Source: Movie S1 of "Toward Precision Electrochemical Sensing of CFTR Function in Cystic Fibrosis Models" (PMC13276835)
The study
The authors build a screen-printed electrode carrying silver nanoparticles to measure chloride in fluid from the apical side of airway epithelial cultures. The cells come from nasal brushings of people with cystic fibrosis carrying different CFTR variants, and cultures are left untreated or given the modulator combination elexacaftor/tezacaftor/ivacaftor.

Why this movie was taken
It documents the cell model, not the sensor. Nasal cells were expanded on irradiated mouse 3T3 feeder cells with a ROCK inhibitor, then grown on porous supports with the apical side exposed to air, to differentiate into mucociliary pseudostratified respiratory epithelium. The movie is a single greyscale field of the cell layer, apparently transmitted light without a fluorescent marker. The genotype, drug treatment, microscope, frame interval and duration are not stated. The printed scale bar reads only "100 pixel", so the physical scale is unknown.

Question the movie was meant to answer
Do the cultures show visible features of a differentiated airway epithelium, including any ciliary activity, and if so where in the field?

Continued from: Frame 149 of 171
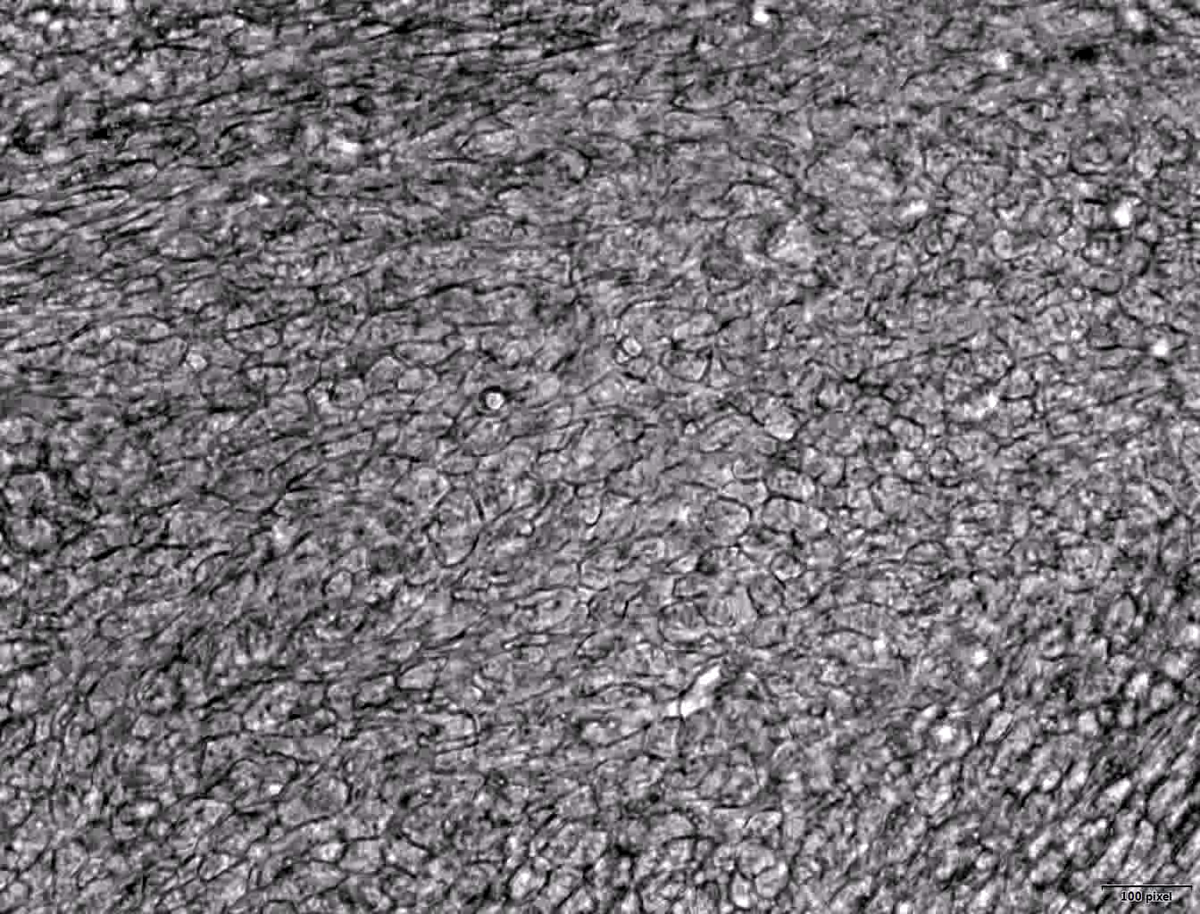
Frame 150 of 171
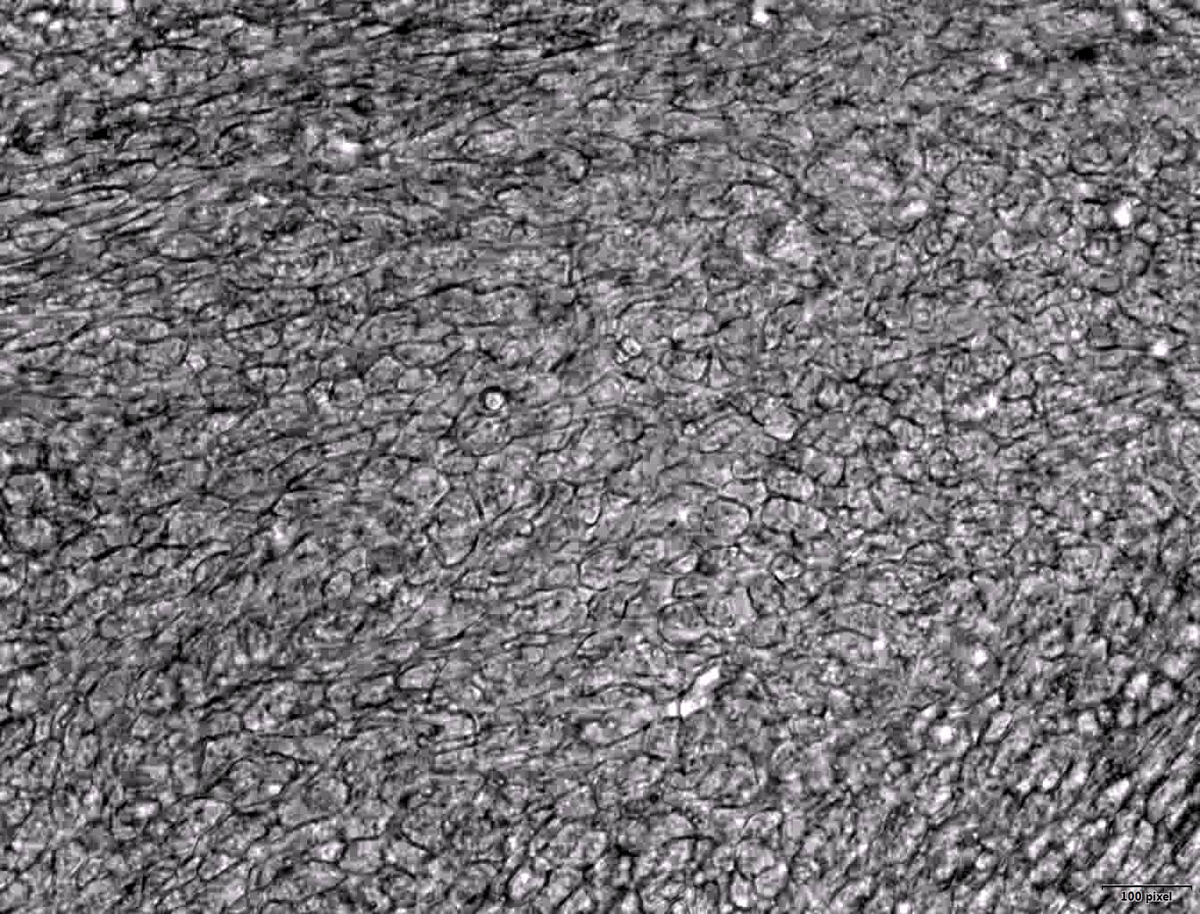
The sheet shows no rearrangement over this single step. The elongated cells keep their parallel alignment, the small compact cells among them hold the same borders, and the bright bodies stay in place, so neither cell sliding nor surface transport is seen.

Grain is redrawn at once in cells of both shapes, sharper in places and blocky in others, on another multiple of ten frames. That shared change is re-encoding. The known beating sites again change more than the tissue around them, by between two and three times in the compact cell below the ring-like body, the elongated cell beyond it and the patch between the cobblestone and corner cells. This is consistent with beating but does not add a rhythm.

The compact cells scattered through the streams suggest that cell shape changes gradually across the layer. Flicker among both shapes shows that shape alone does not identify the multiciliated cells.

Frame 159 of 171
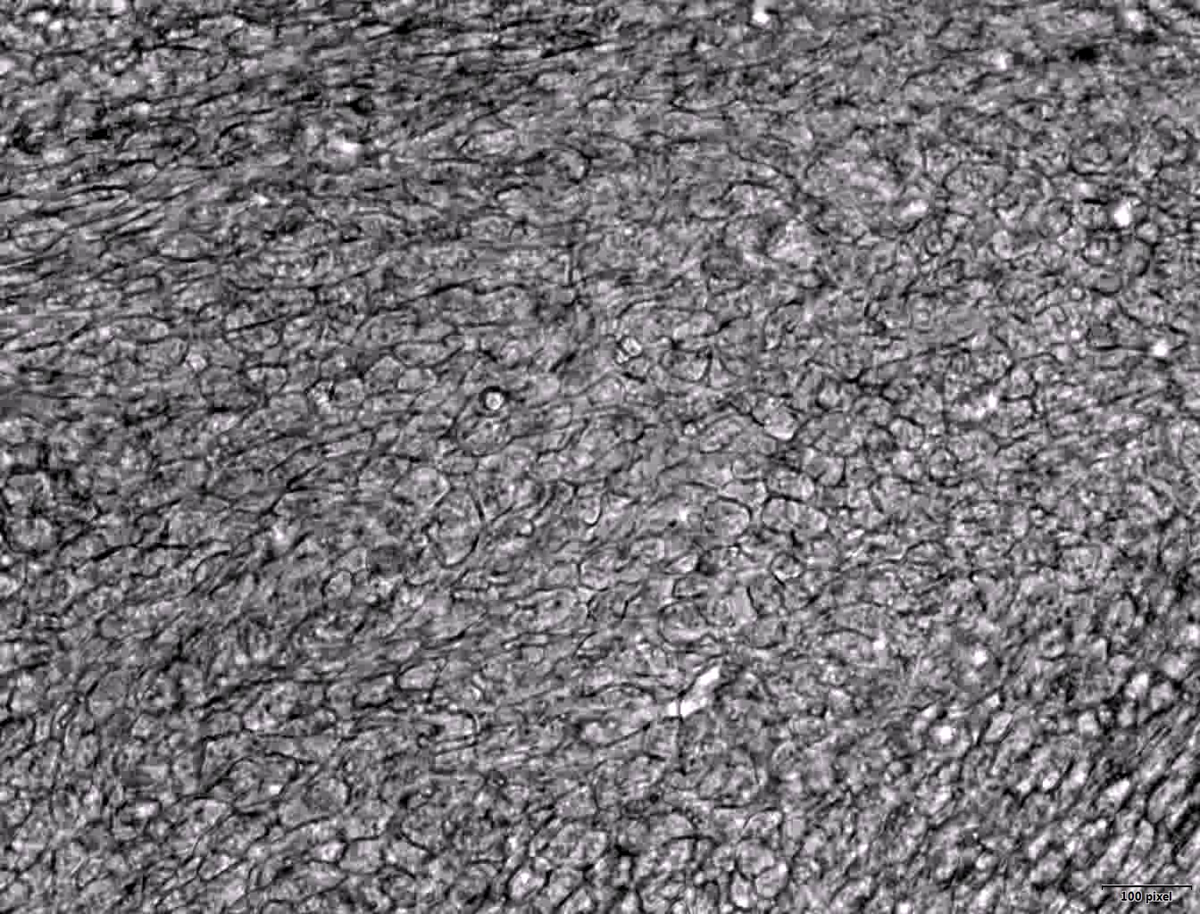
Beating shows clearly over these nine frames, which run between redraws of the image. The compact cell below the ring-like body brightens again near frame 158, the elongated cell beyond it near 157 and the patch beside the bright elongated body near 155, while borders around them stay fixed. Sites that flickered in earlier intervals change well over twice as much as quiet tissue here. Since compression tends to hold old texture still, change confined to these cells is hard to explain by it.

The exposure is evidently short enough for some strokes to show, because cilia averaged over a whole beat would leave only a steady blur. Faster or smaller strokes could still be lost that way in cells that look quiet.

The sheet itself neither crawls, swells nor sheds cells, and no surface flow appears. The layer is therefore ciliated in places, with the true extent unresolved.

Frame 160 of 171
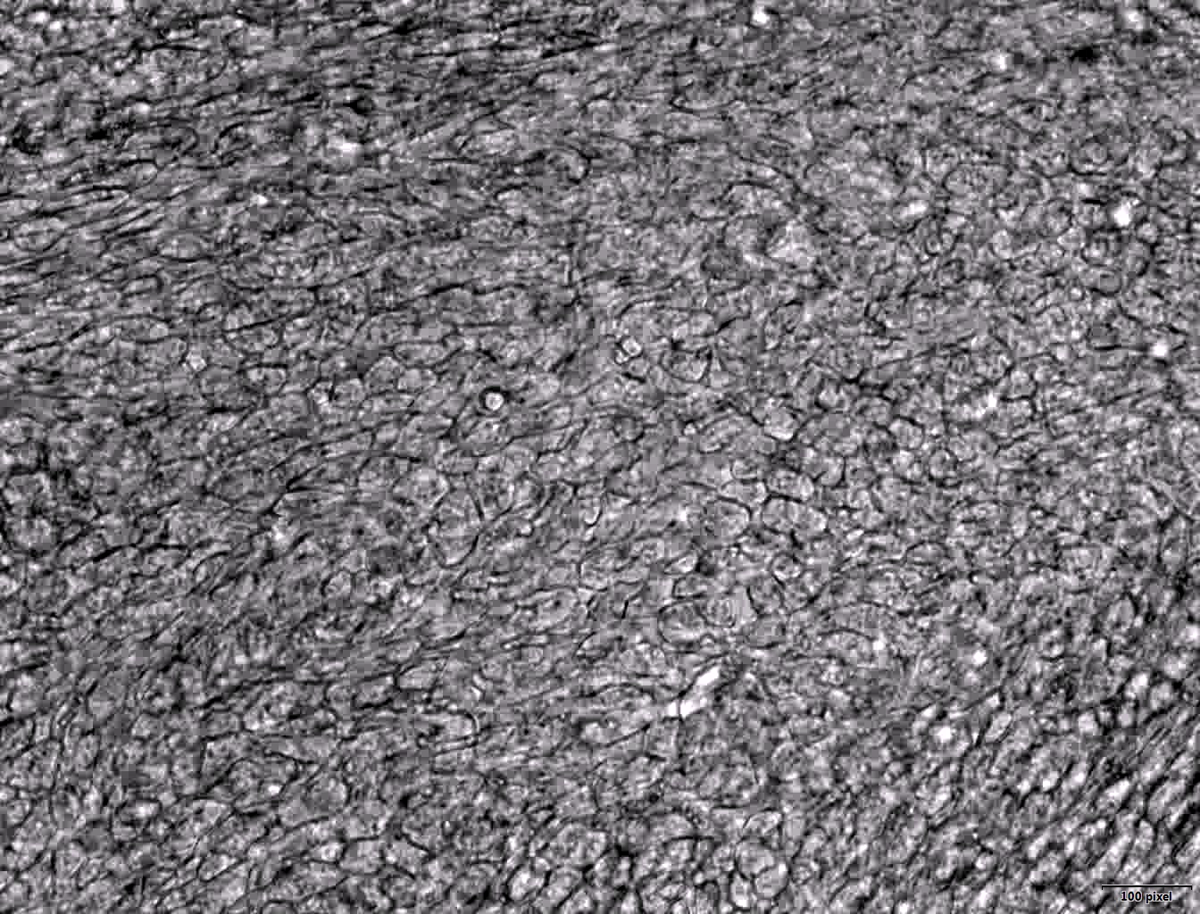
The sheet shows no rearrangement over this single step. The compact cells, the corner cells and the bright bodies between them keep their borders and positions, and nothing is carried along the surface. Grain breaks into square blocks across cells of both shapes, again at a multiple of ten frames, as re-encoding predicts.

Because the image is rebuilt here, structures that return unchanged are unlikely to be old picture carried forward, so the stillness of borders and bright bodies is well supported. By the same reasoning, places that return altered deserve notice: the patch between the cobblestone and corner cells changes nearly three times as much as typical tissue, and beating sites elsewhere about twice as much. They are the cells that flickered before, so cilia at a new point in the stroke are the likely cause.

The faint striations on the curved border survive the redraw, which favours a fixed structure, though not necessarily cilia.

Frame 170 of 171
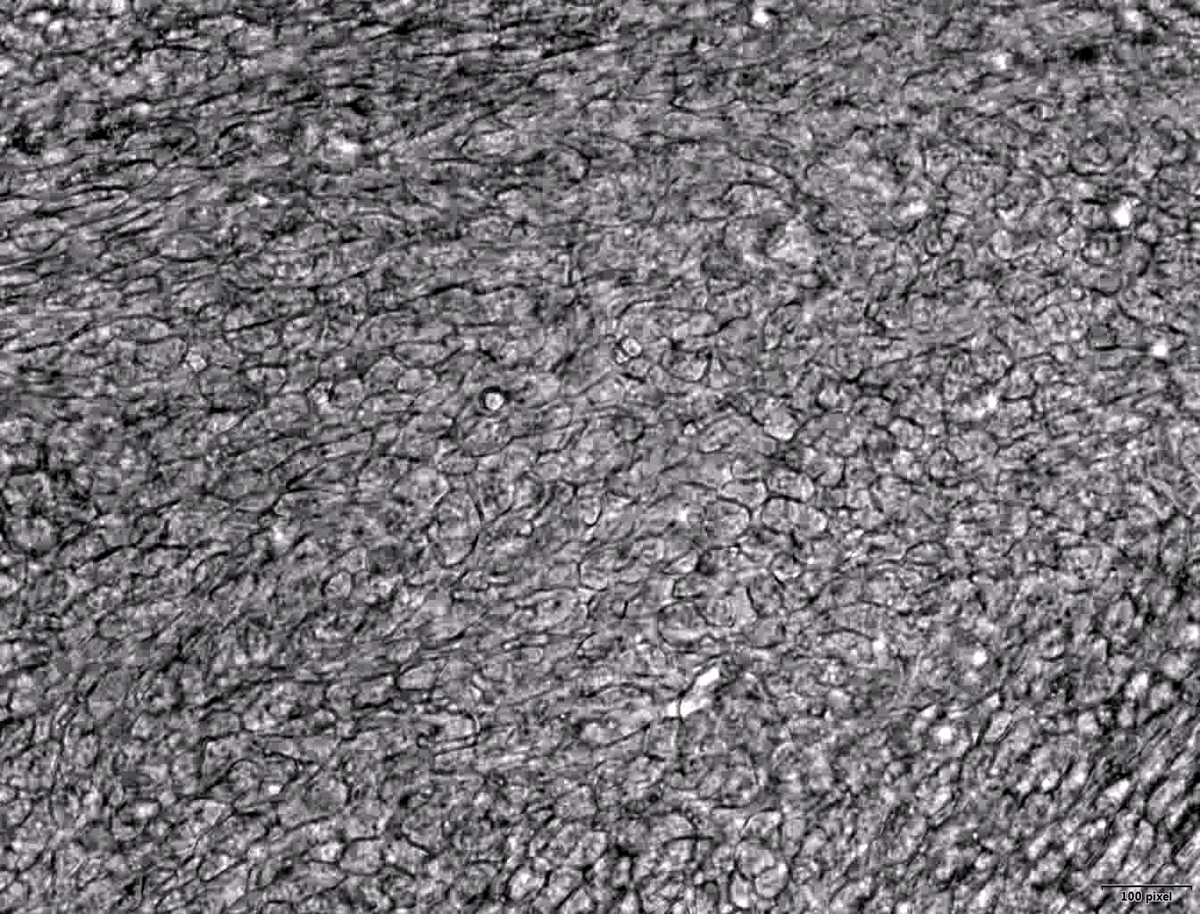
The epithelium ends as a confluent, still sheet with beating cells scattered through it. Between redraws the established sites flicker again, including the compact cell below the ring-like body near frames 164 and 169, while grain elsewhere softens and then sharpens at frame 170 with the re-encoding. Across the movie the field has shifted together by less than a tenth of a cell width, which is stage drift rather than cells sliding.

Beating was strongest in the mixed compact and elongated cells between the ring-like body, the cobblestone patch and the bright elongated body, with a second group beyond the patch and sparser sites in the streams. The corner cells show least. These are minimum numbers, because focus and compression hide weak strokes.

Repeated beating is good functional evidence of multiciliated differentiation, whereas overlapping outlines remain weak evidence of pseudostratification. Uncompressed, high-speed imaging with staining for acetylated tubulin would measure ciliation and true beat frequency. CFTR function remains untested.

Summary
Airway epithelium clears its surface by coupling a sealed cell sheet, mucus and fluid secretion, and beating multiciliated cells. CFTR supports this by carrying chloride and bicarbonate, which helps keep the surface liquid deep and mucus mobile. The movie shows a confluent nasal layer with scattered, very probably ciliary, beating. Compact cobblestone cells, elongated cells in parallel streams and brighter corner cells keep their borders and neighbours from frame 1 to 170. Within that still sheet, about 36 strong patches, mostly about half a compact cell wide, flicker repeatedly in the same places throughout. A compact cell below the ring-like body peaks about every six frames (frames 8, 14, 19 and onward to 169); other sites cycle in about three to ten. The sites show little common phase, so lamp flicker or vibration is unlikely. The video redraws its whole image every tenth frame, which changes texture everywhere, but the local flicker also appears between redraws (frames 91–99 and 151–159). No division, extrusion or directed surface transport is seen.

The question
The answer is yes for ciliary activity, in part of the field, and partial for architecture. The authors' supplement also describes the movie as showing beating cilia. Strong flicker is commonest among mixed compact and elongated cells between the ring-like body, the cobblestone patch and the bright elongated body. A second group lies beyond the patch, a few sites lie in the elongated streams, and the corner cells show little. The clearly flickering area is only about 3% of the field, but that depends on the threshold, and compression, focus and exposure hide weaker strokes. Repeated beating is good evidence that some cells are multiciliated; secretory and basal cells can't be identified, and overlapping outlines only weakly suggest pseudostratification. Other nasal cultures beat at about 5 to 17 Hz when warm [PMC12193728]; if the six-frame cycle is one such stroke, the whole movie lasts only about two to five seconds, too short to judge cell crawling. Undersampling could alter the apparent rhythm, so no frequency in hertz can be given. CFTR, genotype and modulator effects can't be judged: freshly wetted CF cultures can beat like non-CF ones and slow as surface liquid thins [PMC2705187].

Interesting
First, beating cells sit in both compact and elongated regions, each with its own rhythm (for example frames 50–69). Isolated, uncoordinated tufts may be an early stage of ciliation, or the visible part of a fuller coat. I'm confident of the mosaic, but not of its cause. Uncompressed high-speed imaging at several focal heights, with acetylated tubulin and FOXJ1 staining, would separate these.

Second, bright bodies on or in the sheet neither drift nor visibly rock, even with beating cells close by (frames 90–99). They could be lodged within the layer, held by mucus, or out of reach of sparse tufts. Their stillness is well supported, but their identity isn't. Washing, mucin staining, and tracking of added beads would help.

Third, comb-like striations beside a curved border keep their places while faint flicker lies between them (frames 100–123). They could be surface folds or fixed projections on a weakly ciliated cell, or image texture; my confidence is low. Scanning electron microscopy or membrane and cilia staining of the same cell would test this.

